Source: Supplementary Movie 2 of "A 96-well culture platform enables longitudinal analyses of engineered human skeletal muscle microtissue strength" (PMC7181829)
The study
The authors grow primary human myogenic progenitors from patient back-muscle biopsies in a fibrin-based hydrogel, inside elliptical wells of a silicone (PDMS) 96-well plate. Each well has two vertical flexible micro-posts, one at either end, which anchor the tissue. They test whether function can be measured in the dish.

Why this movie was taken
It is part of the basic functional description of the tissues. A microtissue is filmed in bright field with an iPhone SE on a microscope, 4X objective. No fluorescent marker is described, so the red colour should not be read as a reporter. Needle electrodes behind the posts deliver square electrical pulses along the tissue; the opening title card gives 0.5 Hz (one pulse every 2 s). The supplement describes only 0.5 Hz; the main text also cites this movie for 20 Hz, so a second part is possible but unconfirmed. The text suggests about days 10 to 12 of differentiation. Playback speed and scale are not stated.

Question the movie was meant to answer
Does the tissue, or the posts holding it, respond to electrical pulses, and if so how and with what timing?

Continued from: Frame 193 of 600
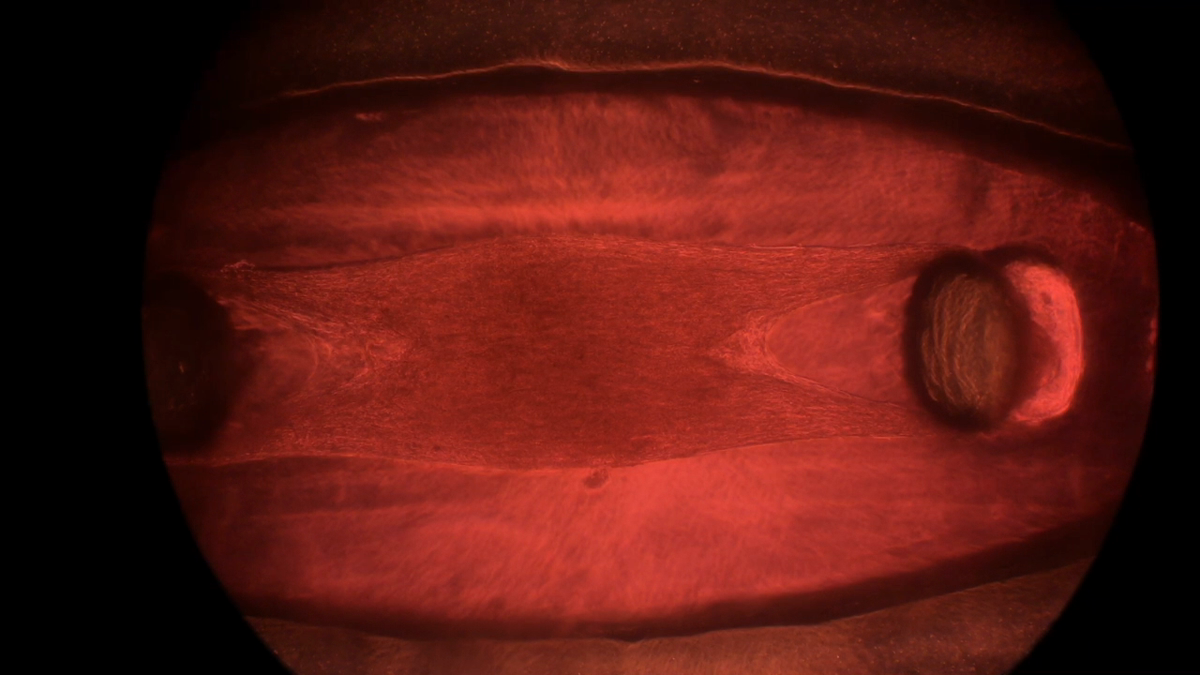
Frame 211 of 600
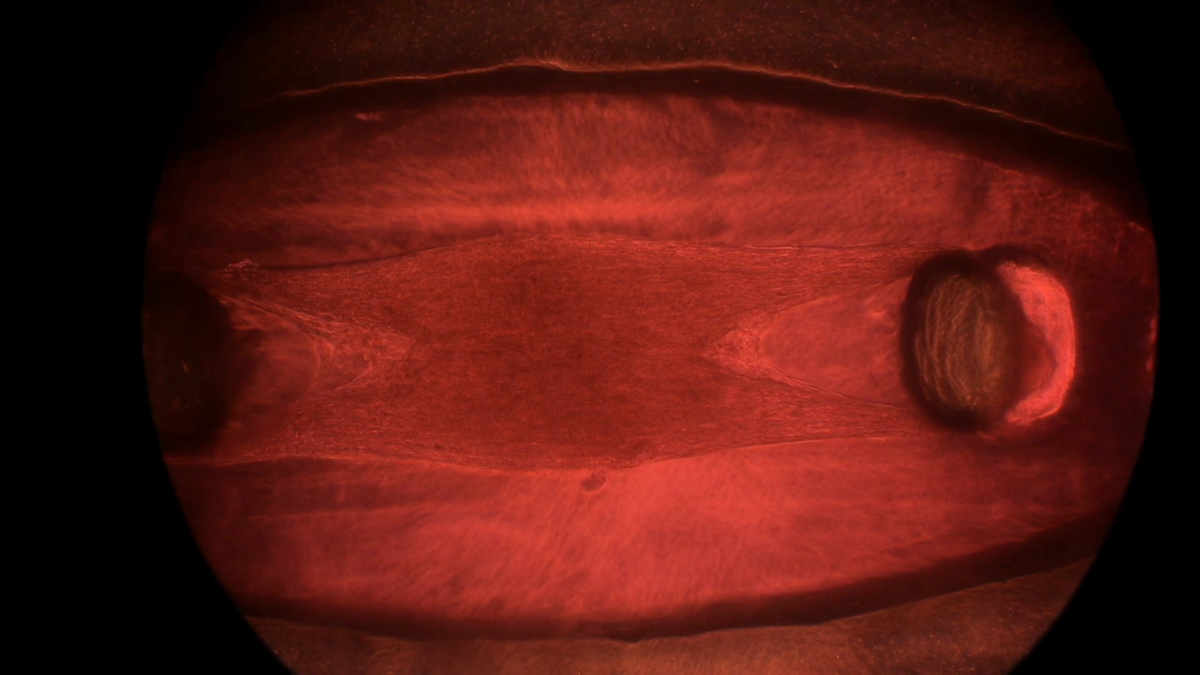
The muscle now actively shortens, the first contraction seen in this movie. It rests through the first half of the interval, then within a few frames the two forks draw toward each other and the fully visible post is pulled inward. Most of the displacement comes early and adds little more by the end, with no return yet. The well walls hold still, so this is not stage drift.

Movement of both ends together suggests many myotubes shortening at once, as a field pulse would cause, probably through calcium release and cross-bridge force transmitted along the arms to bend the post. The fast onset fits a twitch rather than slow matrix compaction. One contraction without a visible pulse cannot exclude synchronous spontaneous activity; relaxation and regular repetition are the next tests.

I suggested the crescent might reveal a lean over a fixed base, but its outer edge moves inward at least as far as the dark post face, so it probably belongs to a moving part of the post.

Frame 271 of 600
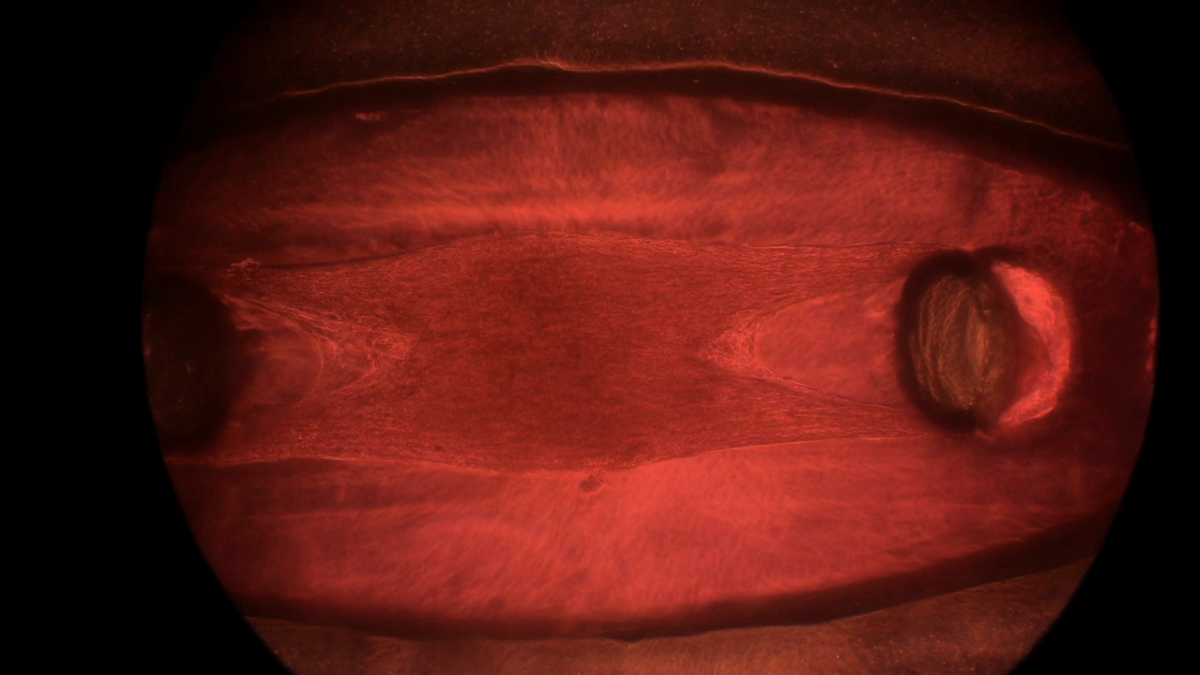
The muscle completes its first contraction, partly relaxes and then shortens again, so its contraction is reversible and recurring. The shortening seen before was only a first step: about 12 frames after that onset a second sharp pull begins, and the fully visible post ends up about two and a half times as far inward as at the end of the last interval. It stays briefly near that extreme, then moves back outward before being pulled in again at the close. The fork nearest it follows, while the well walls stay fixed. The arms and body keep their form, with no sign of tearing or sustained contracture.

The outward return probably combines calcium reuptake by SERCA and cross-bridge detachment with elastic recoil of the bent post. It is not complete: the post is still a little over a quarter of the way in when the next pull starts, so the muscle begins its second contraction under some remaining tension. The crescent dims at maximal pull and brightens on return, probably because the post tilts.

The new pull starts 60 frames after the first. At 30 frames per second, an assumption, this would be 2 s, as expected for 0.5 Hz pacing. One interval, without visible pulses, cannot exclude synchronous spontaneous beating.

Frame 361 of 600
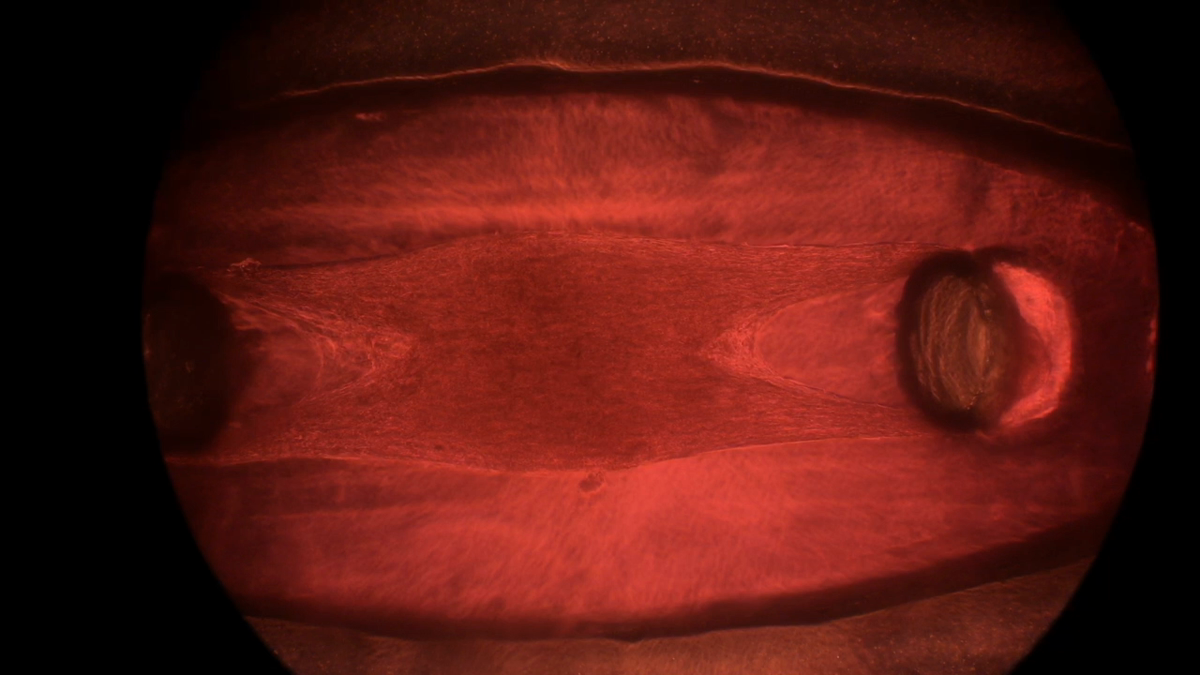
The muscle is now contracting in repeated cycles, and each contraction has two steps. The pull under way at the start of this interval had nearly levelled off when a second sharp pull began, carrying the fully visible post farther inward than in the first contraction. After relaxing, the muscle repeats the sequence: a sharp pull, a short plateau and another sharp pull about 12 frames after the first. Both forks move toward the tissue centre each time, so shortening is shared along the band. Return takes longer than the pull, which fits a twitch whose decay is set by SERCA uptake, cross-bridge detachment and viscoelastic recoil, though calcium is not seen.

There is no flat rest between pulls. The post is still easing outward, with about a fifth of its displacement left, when the next pull interrupts it, so the muscle does not fully relax between contractions. At a similar post position, the forks, arms and striations match the previous frame, with no sign of tearing or lasting contracture.

The onset again comes 60 frames after the last. At 30 frames per second, an assumption, this would be 2 s, as expected for 0.5 Hz pacing. This favours electrical drive, but without a pulse marker regular spontaneous beating is not excluded.

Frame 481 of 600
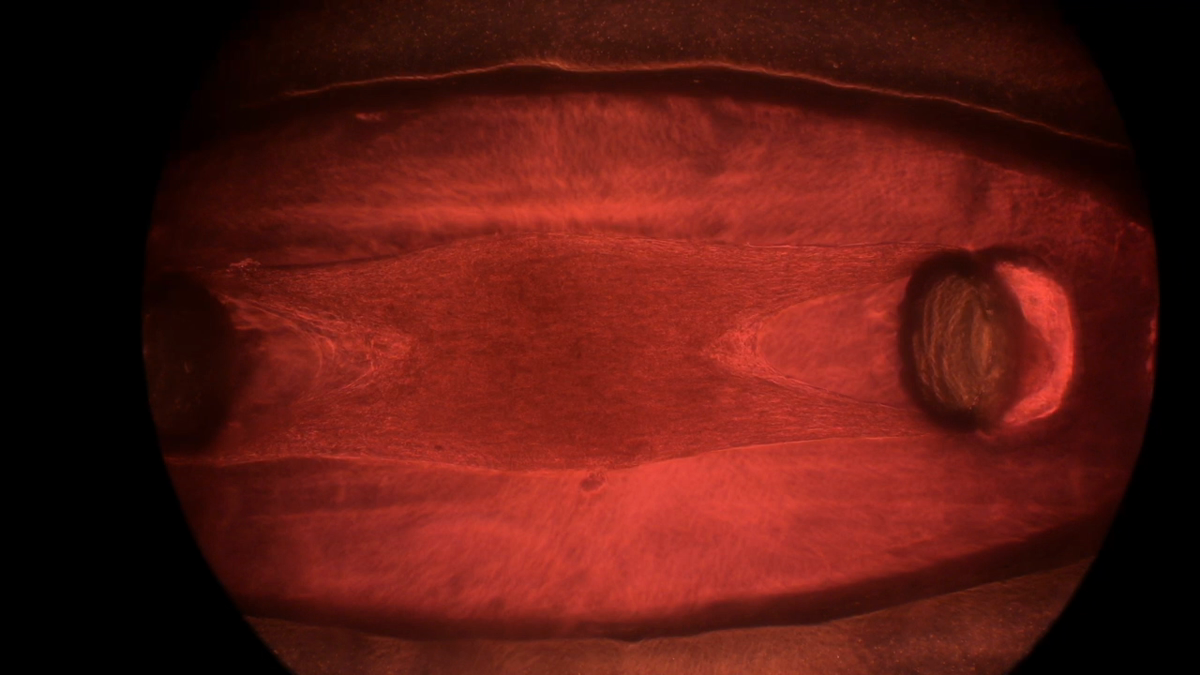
The muscle keeps twitching, with little loss of function. Two more contractions begin in this interval, each 60 frames after the one before. Peak post displacement falls slightly from one to the next, but the post also returns a little farther outward each time, so the stroke of each contraction shrinks by only a few per cent. Neither clear fatigue nor lasting contracture is evident. At a similar phase of the cycle, the forks, arms and striations look as they did in the previous frame.

Shortening again comes in two steps. The fully visible post moves sharply inward, reaches a plateau, then is pulled further as the crescent dims, before a slower return that is slowing but unfinished when the next pull begins. The second step starts abruptly, about 12 frames after the first in both contractions, as before. Such a fixed delay makes a second excitation within each cycle more likely than a gradual spread of peak times among myotubes. The end of a long electrical pulse could supply it, but this is a guess, since no pulse is visible.

The regular 60-frame spacing strengthens the case for pacing over spontaneous beating. Because the muscle relaxes only about 80 to 85 per cent between contractions, the twitches stay separate but start from raised tension, short of fused tetanus.

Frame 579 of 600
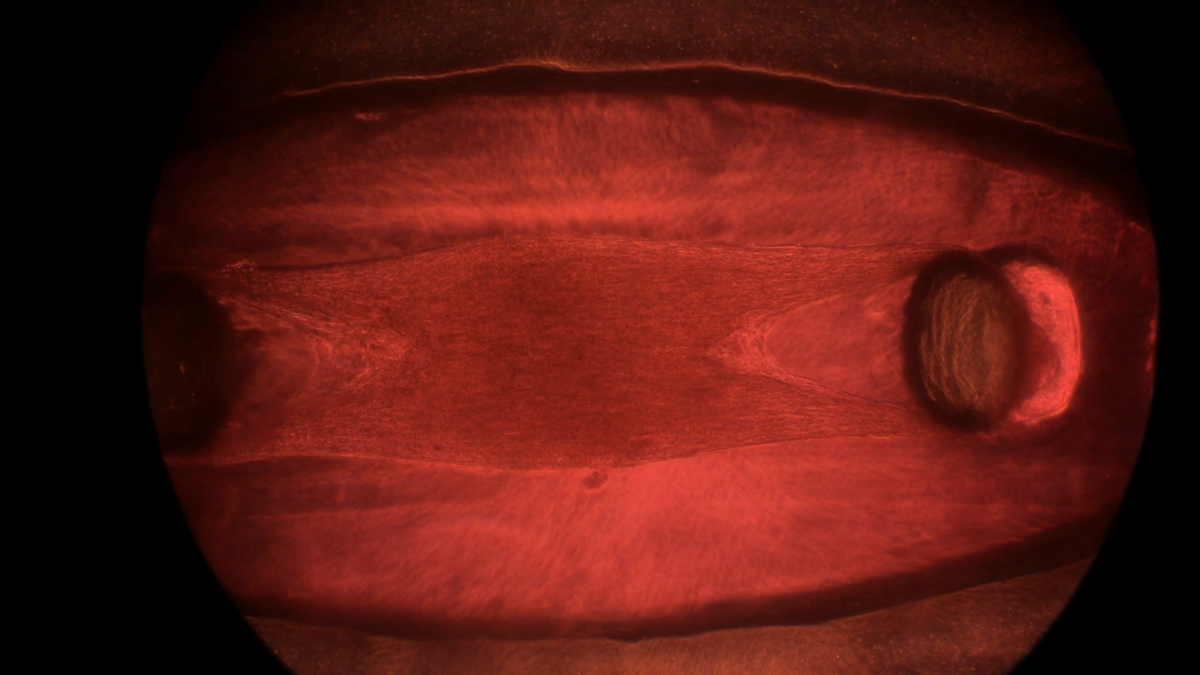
The muscle contracts once more and then settles into rest. A new pull begins near the start of this interval, again 60 frames after the last, and draws both forks and the fully visible post inward. This contraction has only one step: its stroke nearly equals the first step of the earlier twitches, but the second pull due about 12 frames later does not come, so the post reaches only a little over half its usual extreme. The contraction is therefore small because a component is missing, with no sign that the first pull has weakened. If the second step needs its own excitation, such as the end of a long pulse, that stimulus may have been absent; this is a guess.

The post then eases outward, quickly at first and ever more slowly, until it barely moves. The forks lie farther apart than in the previous frame, so tension has fallen along the whole band. The slowing return probably reflects the last cross-bridges detaching as SERCA clears calcium, followed by viscoelastic recoil of gel and post. The arms and striations remain intact.

By the 60-frame rhythm another twitch was due well before the current frame, but none occurs. Pacing may have stopped or a beat may have failed; without a pulse marker these cannot be separated. No fused contraction is seen either.

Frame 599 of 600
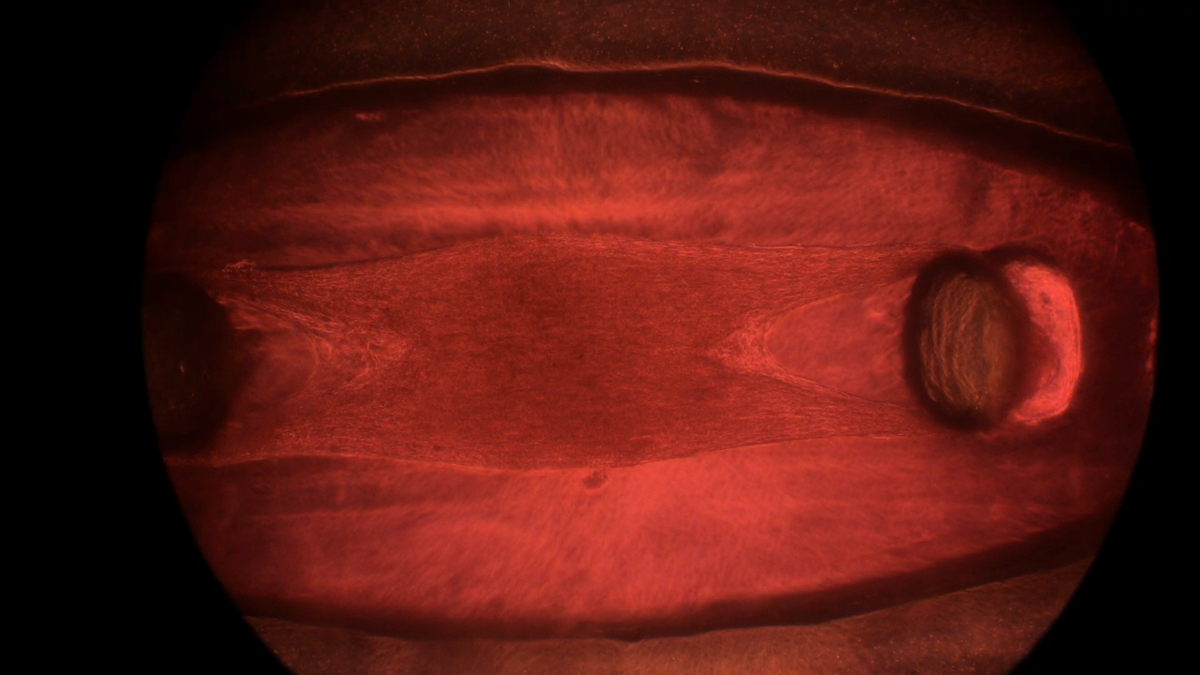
The muscle stays at rest to the end of the clip, its passive tension balanced by the bent posts' elastic resistance. The fully visible post, the crescent behind it and both forks almost hold their places, with only a trace of outward creep left. The post remains inward of its starting position by about 4 per cent of its largest pull, which could be slow viscoelastic recoil of gel and post or a little residual tension. Active tension has probably fallen close to its resting level, with most calcium back in the sarcoplasmic reticulum, though calcium is not measured.

The 60-frame rhythm was exact over six contractions, so a counting error does not explain the missing twitch. Either pacing stopped or the muscle missed a beat; the intact arms and striations show no damage that would explain failure. Rest before and after a run of such regular, whole-tissue twitches fits stimulation switched on and off, but without a pulse marker spontaneous beating that starts and stops is not strictly excluded.

Overall, the tissue shortens reversibly and moves its post in discrete twitches, consistent with 0.5 Hz drive, although it relaxes only partly between them. No fused contraction, as 20 Hz might produce, was seen.

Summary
The microtissue turns myotube force into post bending. In skeletal muscle generally, a pulse depolarises the membrane, calcium leaves the sarcoplasmic reticulum and actomyosin shortens the fibre; SERCA uptake and elastic recoil then reverse it. None of these molecular steps is measured here.

A title card hides the tissue until frame 120. From frame 121 the muscle rests as an aligned band under apparent passive tension, splitting into two arms toward each post. Six contractions follow, starting at about frames 202, 262, 322, 382, 442 and 502, exactly 60 frames apart within one frame. The first five each have two sharp steps, the second about 12 frames after the first; the sixth has only the first step. Each draws both forks together and the visible post inward, then reverses. Between contractions the post is still about 13 to 24 per cent of its largest displacement inward when the next pull starts, so full rest returns only after the run. By frame 599 the post is within about 4 per cent of its starting position, with no obvious damage or lasting contracture.

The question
This movie answers the question partly. It clearly shows that the muscle shortens reversibly and moves its post: compare rest (121), contraction (286) and recovery (599). The posts probably respond passively, since muscle forks and post move together while the well walls stay still.

The 60-frame period is 2 s, matching the title's 0.5 Hz, if playback is real time at 30 frames per second, an assumption. Exact regularity, and rest before and after the run, fit pacing switched on and off. In the paper's movie of spontaneous activity, motion is small, patchy and irregular, which further favours pacing. However, no pulse is visible, so latency and one-to-one capture cannot be measured, and regular spontaneous beating is not strictly excluded. No fused contraction or 20 Hz section appears here; the separate 20 Hz movie, apparently of the same tissue, shows long sustained pulls about 1.4 times as large as the largest twitch.

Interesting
First, the two-step pull. The second step has its own sharp onset and a fixed delay, 0.4 s at the assumed speed, which favours a second excitation over slow calcium removal or asynchronous myotubes. Excitation at both the start and end of a long pulse is one candidate, though later work on this platform used pulses of 60 to 80 ms [PMC13654187, PMC12882220]. I am confident of the shape, less of the cause. Recording the pulse alongside post position, while varying pulse length, would test it.

Second, the last contraction is smaller because its second step is missing. Its stroke, about 40 per cent of the largest visible-post pull, is close to the first steps of the earlier contractions, so weaker recruitment or fatigue is unlikely. Stimulation stopping partway through a cycle could explain it and the silence that follows. Confidence is high for the missing step, low for the reason.

Third, the two ends move unequally: at peak pull, the fork near the fully visible post shifts about twice as far or more as the opposite one, and surface marks on the cropped post move about half as far as the visible post. The body itself converges almost evenly on its middle, so the difference probably arises in arm stiffness or post compliance. Confidence is moderate, as one post is cropped. Filming both posts, calibrating their stiffness and reversing electrode polarity would test it.

